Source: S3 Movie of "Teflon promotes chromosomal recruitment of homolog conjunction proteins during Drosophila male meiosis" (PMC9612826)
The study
Drosophila males pair and separate homologous chromosomes in meiosis without crossovers. Four proteins (SNM, UNO, MNM and Teflon, TEF) are known to be needed to hold homologs together; tef was known from mutants to be needed for autosomes. The authors study where TEF is present and what it does, partly by overexpressing these proteins in spermatocytes.

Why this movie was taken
It shows spermatocytes overexpressing TEF alone, as EGFP-tagged TEF (bam>tef-EGFP: UASt-tef-EGFP driven by bamP-GAL4-VP16), for comparison with cells overexpressing the other proteins without or with TEF. A spermatocyte cyst released from a testis into culture medium is filmed through meiosis I by spinning disc confocal microscopy. Single panel, maximum intensity projections of z-stacks (40 sections, 0.5 µm apart according to the methods). Green: TEF-EGFP. Magenta: His2Av-mRFP, a histone marking chromosomes. Clock in h:min:sec, 0:00:00 to 1:45:00; 140 frames, so about 45 s apart. Scale bar 7 µm.

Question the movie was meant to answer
In cells overexpressing TEF-EGFP, how are the chromosomes arranged and how do they behave during meiosis I, and is any TEF-EGFP signal visible, and where?

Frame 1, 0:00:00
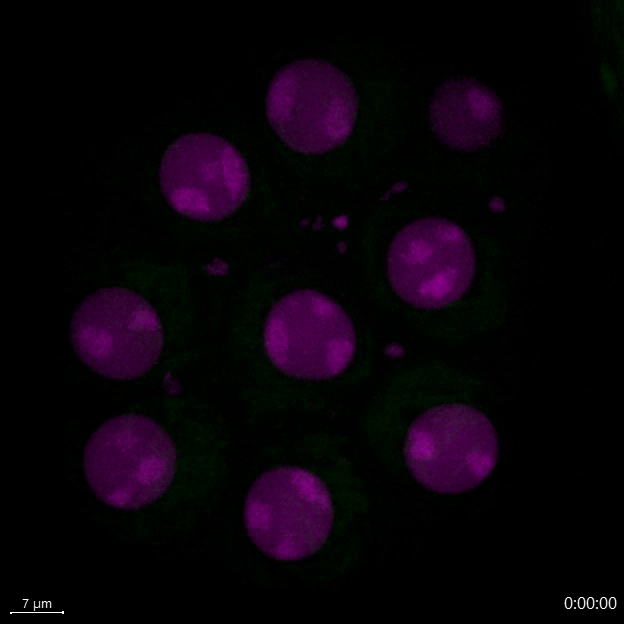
These are primary spermatocytes of one *Drosophila* cyst, normally 16 sister cells, with nine nuclei in view. Males make no crossovers, so each homolog pair (X–Y, the large autosomes 2 and 3, and tiny 4) must be held together by SNM, UNO, MNM and, for autosomes, TEF. In normal cells this linkage lets each bivalent attach to opposite spindle poles and resist the pull until anaphase I, when it is released. Here bamP-GAL4-VP16 drives excess TEF-EGFP, testing whether extra TEF alone gathers visibly on chromosomes or disturbs their pairing, alignment or separation.

The cells are still in late prophase I, before nuclear envelope breakdown. His2Av-mRFP fills round nuclei about 12 µm across with sharp edges, so the envelope still confines the unincorporated histone. Within each nucleus the chromatin forms two or three diffuse, well-separated masses, mostly against the periphery. That fits the territories of the major bivalents, some probably overlapping in projection, with condensation barely begun.

TEF-EGFP forms no distinct spots on the chromatin. Only a very faint haze lies in the surrounding cytoplasm, which could be low-level TEF-EGFP or autofluorescence. Despite the strong driver, TEF therefore shows no detectable chromosomal accumulation so far; low levels there could escape detection.

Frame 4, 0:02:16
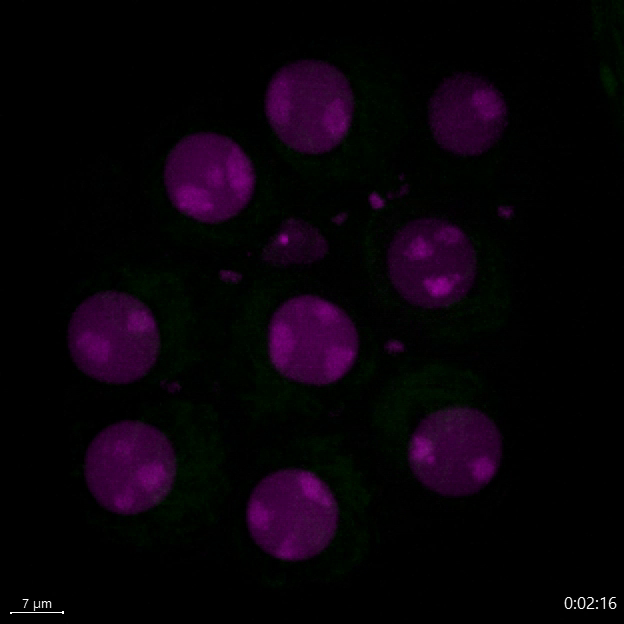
The spermatocytes are moving toward meiosis I at slightly different rates, with one cell beside the central spermatocyte taking the lead. Its free nucleoplasmic His2Av-mRFP falls steadily while its three chromatin masses become more compact and sharply textured, so the bivalents are probably starting to condense. The nuclear outline is still round and crisp. The falling free pool could mean that the envelope is becoming leaky just before breakdown, although no histone build-up is detectable in the cytoplasm. The spermatocyte nearest to it on one side may be starting the same change; most of the others are still in late prophase, with diffuse, separate territories.

A small, faint nucleus with a single bright spot appears too abruptly to have formed here. It has probably moved into the imaged volume and may be a somatic cyst cell.

TEF-EGFP remains undetectable as spots on chromatin, even where condensation has begun; only the faint cytoplasmic haze persists.

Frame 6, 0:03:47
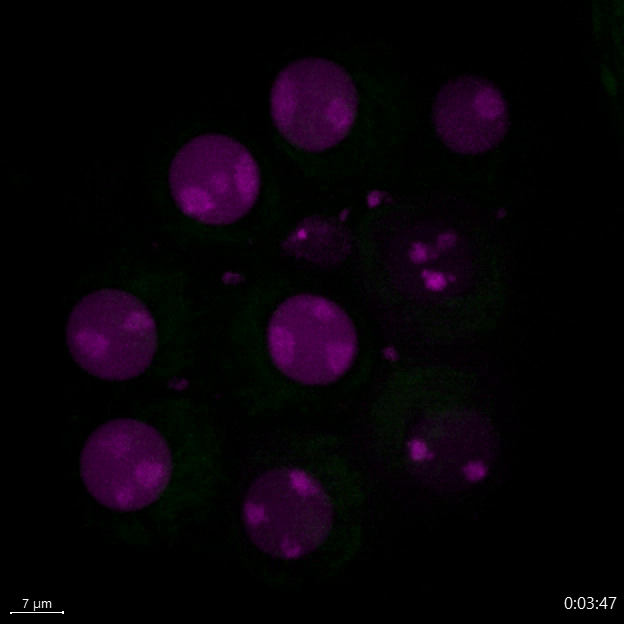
Two spermatocytes have now entered meiosis I by opening their nuclear envelopes. In the lead cell and the neighbour suspected earlier, free His2Av-mRFP drains from the nucleoplasm within about 90 seconds, leaving only a dim round ghost. The soluble histone is probably escaping and being diluted in the large cytoplasm, which supports the earlier reading of a leaky envelope. The ghost's persistence fits other work showing that membranes stay around the nuclear region in fly spermatocytes after the envelope becomes permeable.

The next cell along that side of the cyst is now losing its free histone too, while the others remain in late prophase. Entry thus passes between adjacent sisters, perhaps because ring canals share Cdk1 activators.

The chromatin left behind condenses into compact clumps, three in the lead cell and two in its neighbour, still well apart. Excess TEF has therefore not visibly blocked condensation or scattered the chromosomes. No TEF-EGFP spots appear on them.

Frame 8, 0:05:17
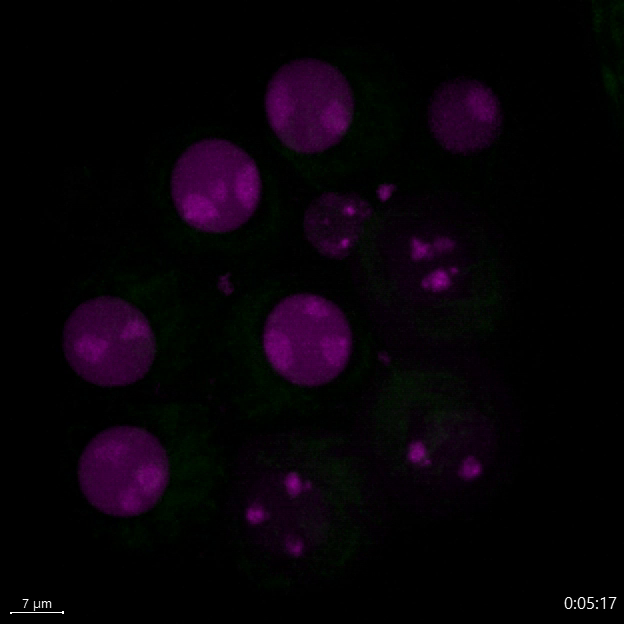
The third spermatocyte has now completed the step its two neighbours took before it. Its free His2Av-mRFP drains to a faint ghost within about 90 seconds, leaving three compact clumps, so it has probably entered prometaphase I. The similar speed fits a switch-like opening of the envelope. The other six spermatocytes keep their free histone and diffuse territories.

In all three opened cells the clumps stay apart and barely move, so spindle microtubules are probably not yet pulling hard on them. A tiny speck lies beside one clump in each cell. It could be the small chromosome 4 bivalent or an uneven part of a larger one. Pairing looks undisturbed so far, but individual homologs cannot be resolved.

TEF-EGFP still forms no spots on these chromosomes. The cytoplasmic haze remains weaker over the former nucleus although histone has escaped, which suggests organelle-bound signal or autofluorescence rather than freely diffusing TEF.

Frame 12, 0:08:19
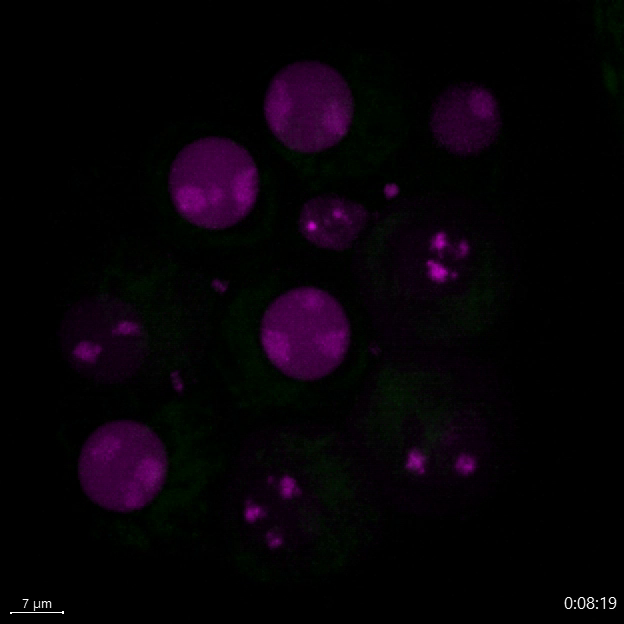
A fourth spermatocyte has now opened its nuclear envelope. Its free His2Av-mRFP fades gradually at first, then drops to a faint ghost in about 90 seconds, and its two diffuse territories tighten into compact clumps. The similar course suggests the same permeability switch. This cell lies across the cyst from the first three, while the central spermatocyte and the one just below it still hold their histone. That weakens the earlier idea that entry simply passes between adjacent sisters. Ring-canal links need not match apparent neighbours, or each cell may reach its own Cdk1 threshold.

In the earlier three cells, the clumps are becoming more lobed. In one three-clump cell, one clump has shifted by 2–3 µm relative to the other two, so microtubules are probably starting to capture bivalents. No metaphase alignment or clear homolog separation is visible yet.

TEF-EGFP still forms no spots on the chromosomes, including those newly condensed.

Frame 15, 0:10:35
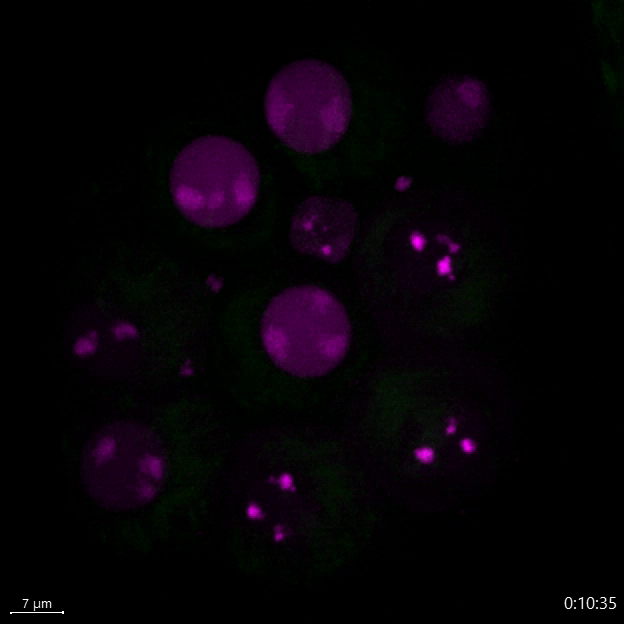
A fifth spermatocyte, next to the fourth across the cyst, is now opening its nuclear envelope. Its free His2Av-mRFP falls most steeply over the last 90 seconds while its diffuse territories tighten into three masses. The fourth cell's nuclear ghost keeps fading.

The first three cells are condensing further, their clumps becoming smaller, brighter and smoother. One cell previously counted with two clumps has three: the third was probably outside the imaged volume and now appears as a small two-lobed body. Three large bodies fit intact X–Y, second and third bivalents, though homologs remain unresolved. Clumps in two of these cells move 2–3 µm without gathering on a common plate, consistent with early, unbalanced microtubule pulling in prometaphase I. Condensation and movement thus proceed despite the TEF transgene.

TEF-EGFP still forms no lasting spots on chromosomes; a single-frame speck beside one clump coincides with a line of similar specks, so it is probably a detector hit.

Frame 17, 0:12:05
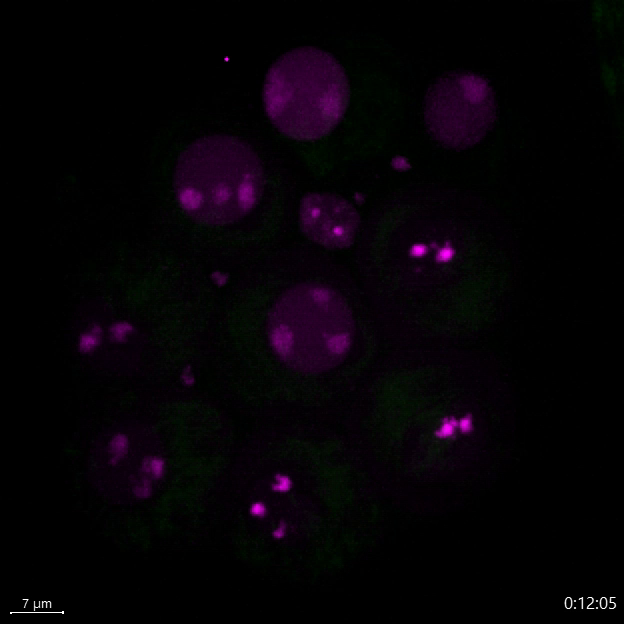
Two of the first three spermatocytes to open now show their bivalents drawing together, as expected if kinetochores have been captured and bivalents are moving toward the spindle middle. In one, three clumps spread over 5–6 µm come together within 45 seconds into a tight, lobed group. In the other, two large clumps now lie about 3.5 µm apart with a smaller body between them. Such speed suggests microtubule-motor transport, though overlap in projection could exaggerate the gathering. The third cell's clumps stay apart but become stretched or lobed, perhaps under tension. None shows homologs separating, so linkage appears to hold despite the TEF transgene.

The central spermatocyte and one above it now lose free His2Av-mRFP, mostly in the last 45 seconds, as their territories tighten; they are probably the sixth and seventh to open. The fifth cell has faded to a ghost. The topmost cell still keeps its histone.

TEF-EGFP forms no spots even on these gathered bivalents.

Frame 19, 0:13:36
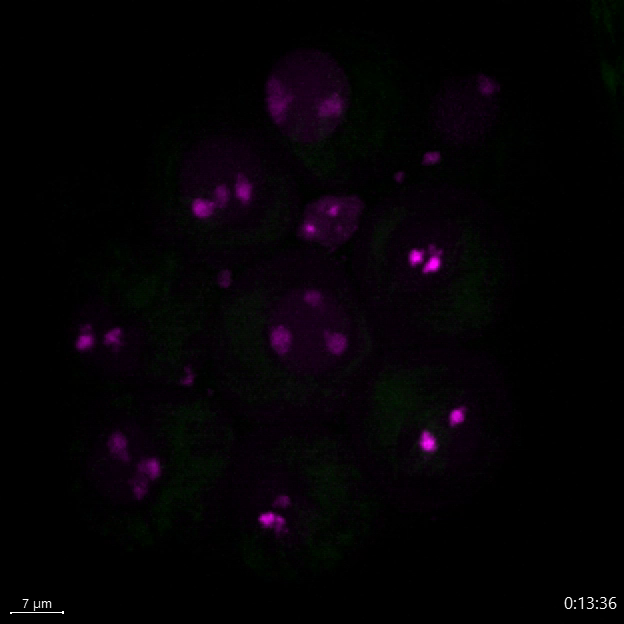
The lead spermatocytes are still in prometaphase I, with bivalents shuttling rather than settling on a plate. In the cell whose clumps had just gathered, the group strings out into a line, then becomes two compact bodies about 5 µm apart, the third probably merged or overlapping. The earlier gathering was therefore transient, not congression. Such reversals fit kinetochores losing and regaining microtubules until both homologs face opposite poles. Whole bivalents probably moved apart here, rather than homologs separating. Its neighbours instead draw together: one pair closes from about 3.5 to 2.3 µm, and the bottom cell's three clumps group mostly in the last 45 seconds.

The cell above the central one fades to a ghost, the central one continues losing free His2Av-mRFP, and the upper-right spermatocyte opens as the eighth. The topmost cell now begins its loss too, so all nine have entered or are entering meiosis I within about 10 minutes.

TEF-EGFP still forms no chromosomal spots; a faint haze beside the lead cell's bivalents remains ambiguous.

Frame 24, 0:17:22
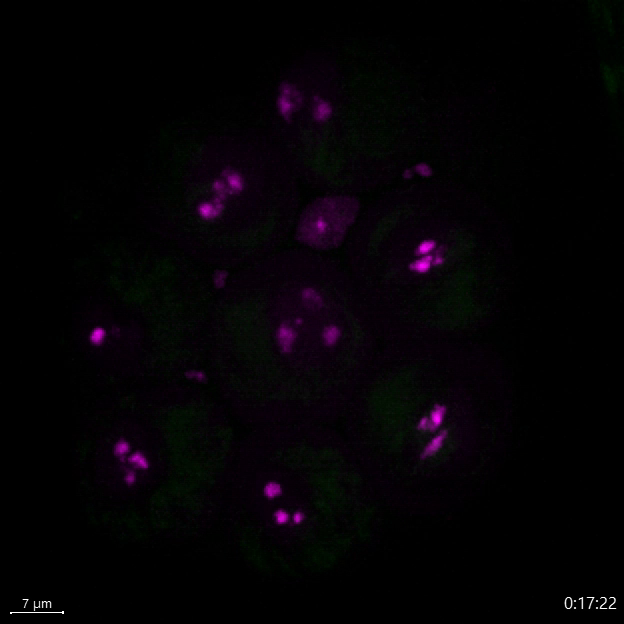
One of the two lead spermatocytes, the lower of the pair that opened together, is probably achieving bipolar attachment. Its bivalents shuttle as compact bodies for most of the interval, then in the last 45–90 seconds stretch along roughly the same axis, one reaching about 5 µm. Parallel stretching is expected when the homologs of each bivalent are pulled toward opposite poles while still linked. The upper lead cell shows similarly aligned, less elongated bivalents. So linkage appears to bear spindle tension despite the TEF transgene.

The bottom cell lags: its grouped clumps scatter within 45 seconds and keep rearranging as rounded bodies, so that gathering was also transient.

The topmost cell loses most free His2Av-mRFP within about 90 seconds and begins condensing. The central cell had lost its pool equally fast just before; what lingers there is a faint nuclear ghost that fades over several minutes, as expected where membranes still surround the opened nucleus. A small body separating from one of its masses is probably the chromosome 4 bivalent.

TEF-EGFP still forms no spots, even on stretched bivalents.

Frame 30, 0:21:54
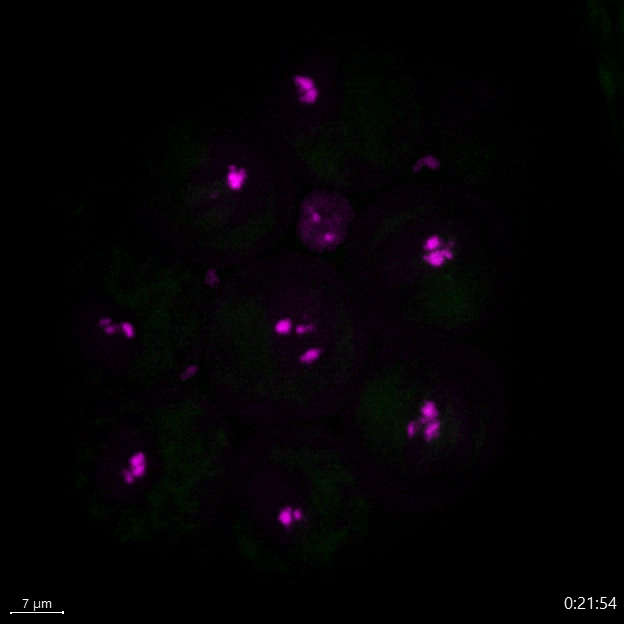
The spermatocytes are gathering their condensed bivalents, most likely by kinetochore–microtubule capture and transport toward the spindle middle. In the cell above and to the left of the central one, three masses spread over about 6 µm converge steadily into one bright cluster. The topmost cell's two masses do the same more slowly. The bottom cell's clumps collapse together within about 90 seconds and this time stay grouped, about 15 minutes after its envelope opened. That fits the roughly 15 minutes normal spermatocytes need to bi-orient their last bivalent (PMC5957430).

The lower lead cell's elongated bivalents shorten into compact, lobed bodies, so its earlier stretch was transient and the suggested bipolar attachment had not stabilised. No homologs visibly separate. The central cell finishes condensing, and its three bodies begin to shift but remain apart.

The intact nucleus between the central and topmost cells keeps its free histone and is probably somatic. It is additional to the nine spermatocytes; the upper-right one has opened, and its chromosomes have faded out of the imaged volume.

TEF-EGFP still forms no chromosomal spots, so gathering proceeds without detectable TEF accumulation.

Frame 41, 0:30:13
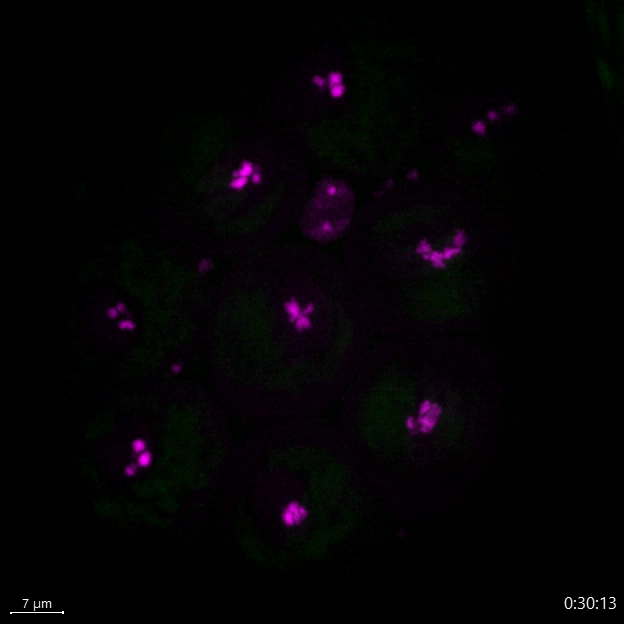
One spermatocyte, the upper of the two lead cells, is probably starting anaphase I. Its bivalents hold a compact, finely striped plate for about seven minutes, as expected under balanced spindle tension. Within the last 90 seconds the plate opens into a V-shaped string about 6 µm across. The slow hold followed by sudden lengthening fits release of homolog linkage, with chromatin still spanning the middle. Two clear polar sets have not formed, so transient stretching remains possible.

The lower lead cell's clumps also close into a striped group, suggesting metaphase alignment. The central cell's three bodies converge steadily into one cluster, and the bottom cell keeps its chromosomes tightly gathered. The upper-left cell stretches its group into two bodies, then draws them back together, while the topmost and lower-left cells still rearrange separate clumps.

The free-histone nucleus stays intact, strengthening its somatic identity. The upper-right spermatocyte's condensed bodies rise back into the imaged volume over the last few minutes, so this ninth sister has condensed its chromosomes like the others.

TEF-EGFP still forms no chromosomal spots, even in the opening plate.

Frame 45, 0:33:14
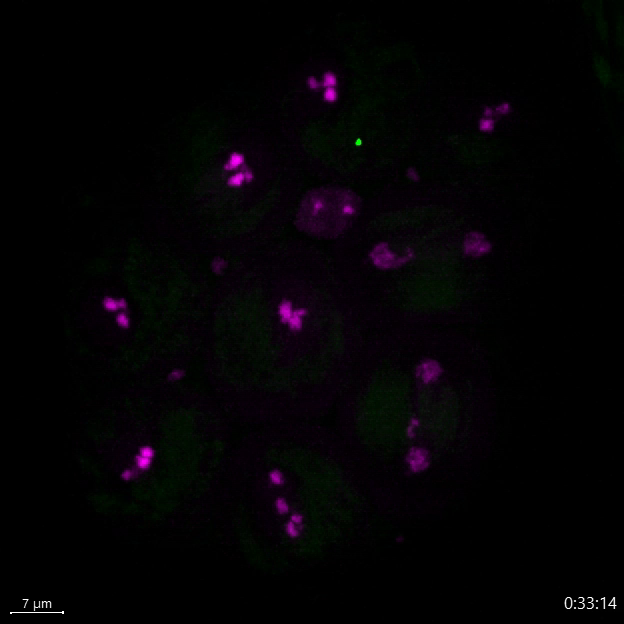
Two spermatocytes have now released their homologs in anaphase I, confirming the start suspected in the upper lead cell. There, the chromatin string breaks in two and collects at opposite poles. The lower lead cell's group splits abruptly at nearly the same time. In both, separation is fast and then slows, to about 12 µm between sets. Release began 27–28 minutes after their envelopes opened. Excess TEF-EGFP has not locked the homologs together.

Some chromatin lags in each cell. In the upper lead cell it rejoins one polar set as a tail. In the lower one, a small body stays behind near one pole and becomes two-lobed, as if a single bivalent is being stretched late. X–Y and occasionally other bivalents also separate late in normal spermatocytes (PMC5957430), so this need not be an effect of TEF. Equal segregation cannot be confirmed.

The bottom cell, third to open, stretches from a tight cluster into a 7 µm string of bodies, perhaps starting anaphase, though it has scattered before. The others keep bright, clustered bivalents.

TEF-EGFP marks neither the separating nor the lagging chromosomes; the one bright speck, away from chromatin, lasts a single frame.

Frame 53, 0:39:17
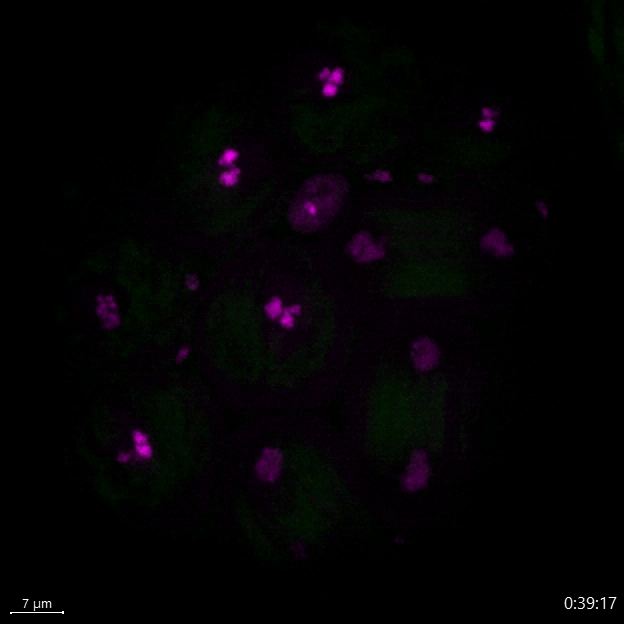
The bottom spermatocyte has now entered anaphase I, so its stretched string was not another transient rearrangement. Within about 90 seconds the string resolves into a large polar set and a small, faint one, which end about 11 µm apart, roughly 30 minutes after envelope opening as in its sisters. The imbalance could mean missegregation, but the faint set may lie partly outside the imaged volume.

The two lead cells elongate further, from about 11.5 to 15–17 µm between sets, as expected for anaphase B spindle elongation. In the lower one, the two-lobed lagging body divides between the poles: its halves part, become tails on opposite sets within about 90 seconds, and merge. That is what late separation of one bivalent's homologs should look like, so this one is released rather than stranded.

The cell left of the central one loosens its bright clumps into a single dimmer, striped mass, about 30 minutes after it opened. This is probably anaphase I seen nearly along the spindle, with the second set outside the imaged volume. The others keep bright clusters.

TEF-EGFP still forms no chromosomal spots. The haze now fills a block between the separated sets, fitting mitochondria or membranes along the spindle.

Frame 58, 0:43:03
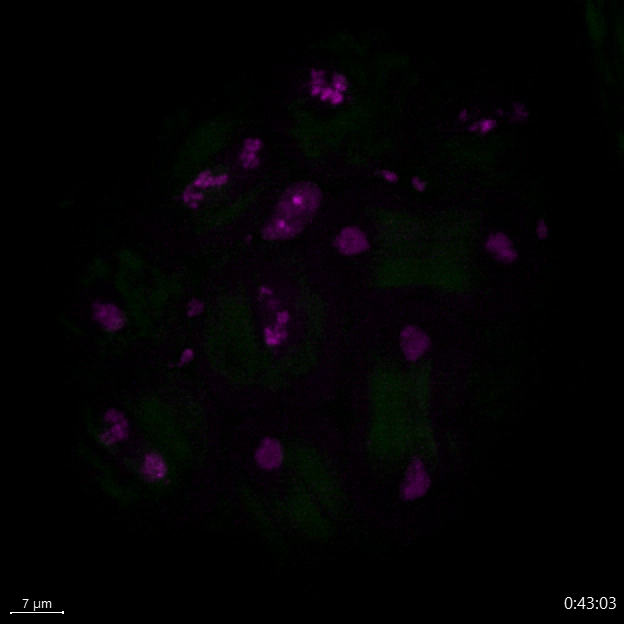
A wave of homolog release is passing through the remaining spermatocytes. The upper-left and lower-left cells stretch their clustered bivalents, then divide them into opposing sets within about two minutes, now 7–8 µm apart. The central cell and the partly imaged upper-right cell follow, but their chromatin is still strung out, with pieces between the poles. The topmost cell's cluster opens into two arms, probably the onset of anaphase I. Each of these five cells starts about 29–30 minutes after its own envelope opened, close to the lead cells' 27–28 minutes. Cells that opened late therefore also separate late, by nearly the same interval. TEF excess thus allows separation on a consistent schedule, although trailing chromatin leaves equal segregation unproven.

The two lead cells elongate 2–3 µm more, and their sets become smoother and rounder, probably nearing telophase. The left cell's set smooths in the same way, supporting its reading as an anaphase set. The bottom cell's faint set disappears, probably leaving the imaged volume.

TEF-EGFP shows no distinct chromosomal spots through this release; only the haze beside the separating sets persists.

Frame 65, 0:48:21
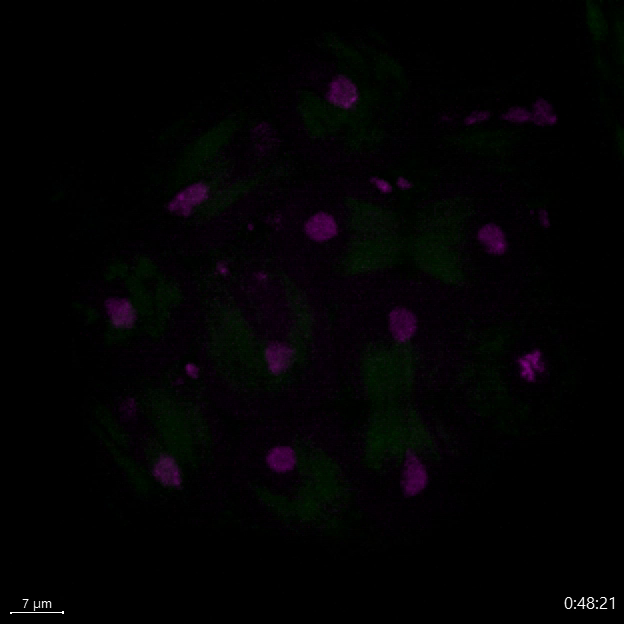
The two lead spermatocytes are now starting cytokinesis. The fibrous haze between the chromosome sets narrows to a waist, giving a bow-tie in the upper lead cell and a shallower pinch in the lower one, as expected from a contractile ring squeezing spindle-associated mitochondria. Mitochondrial autofluorescence has been used in such cells to see the furrow (PMC5957430), so this haze need not contain TEF-EGFP at all. The pinch comes about 15 minutes after anaphase onset, in the same order as the cells separated, while their rounded sets move 2–3 µm farther apart.

The topmost cell confirms anaphase I: its two arms resolve into one compact set and a faint partner that soon disappears. In the central cell, trailing pieces move to the upper pole within about two minutes, but that set stays small and fades. Partners also fade in the upper-left and lower-left cells, so movement out of the imaged volume is likely, and equal segregation remains unproven. The upper-right cell keeps a 12–14 µm chromatin string, suggesting persistent laggards.

The presumed somatic nucleus leaves view, and another condensed sister set enters at the cyst's edge. TEF-EGFP still marks no chromosomes.

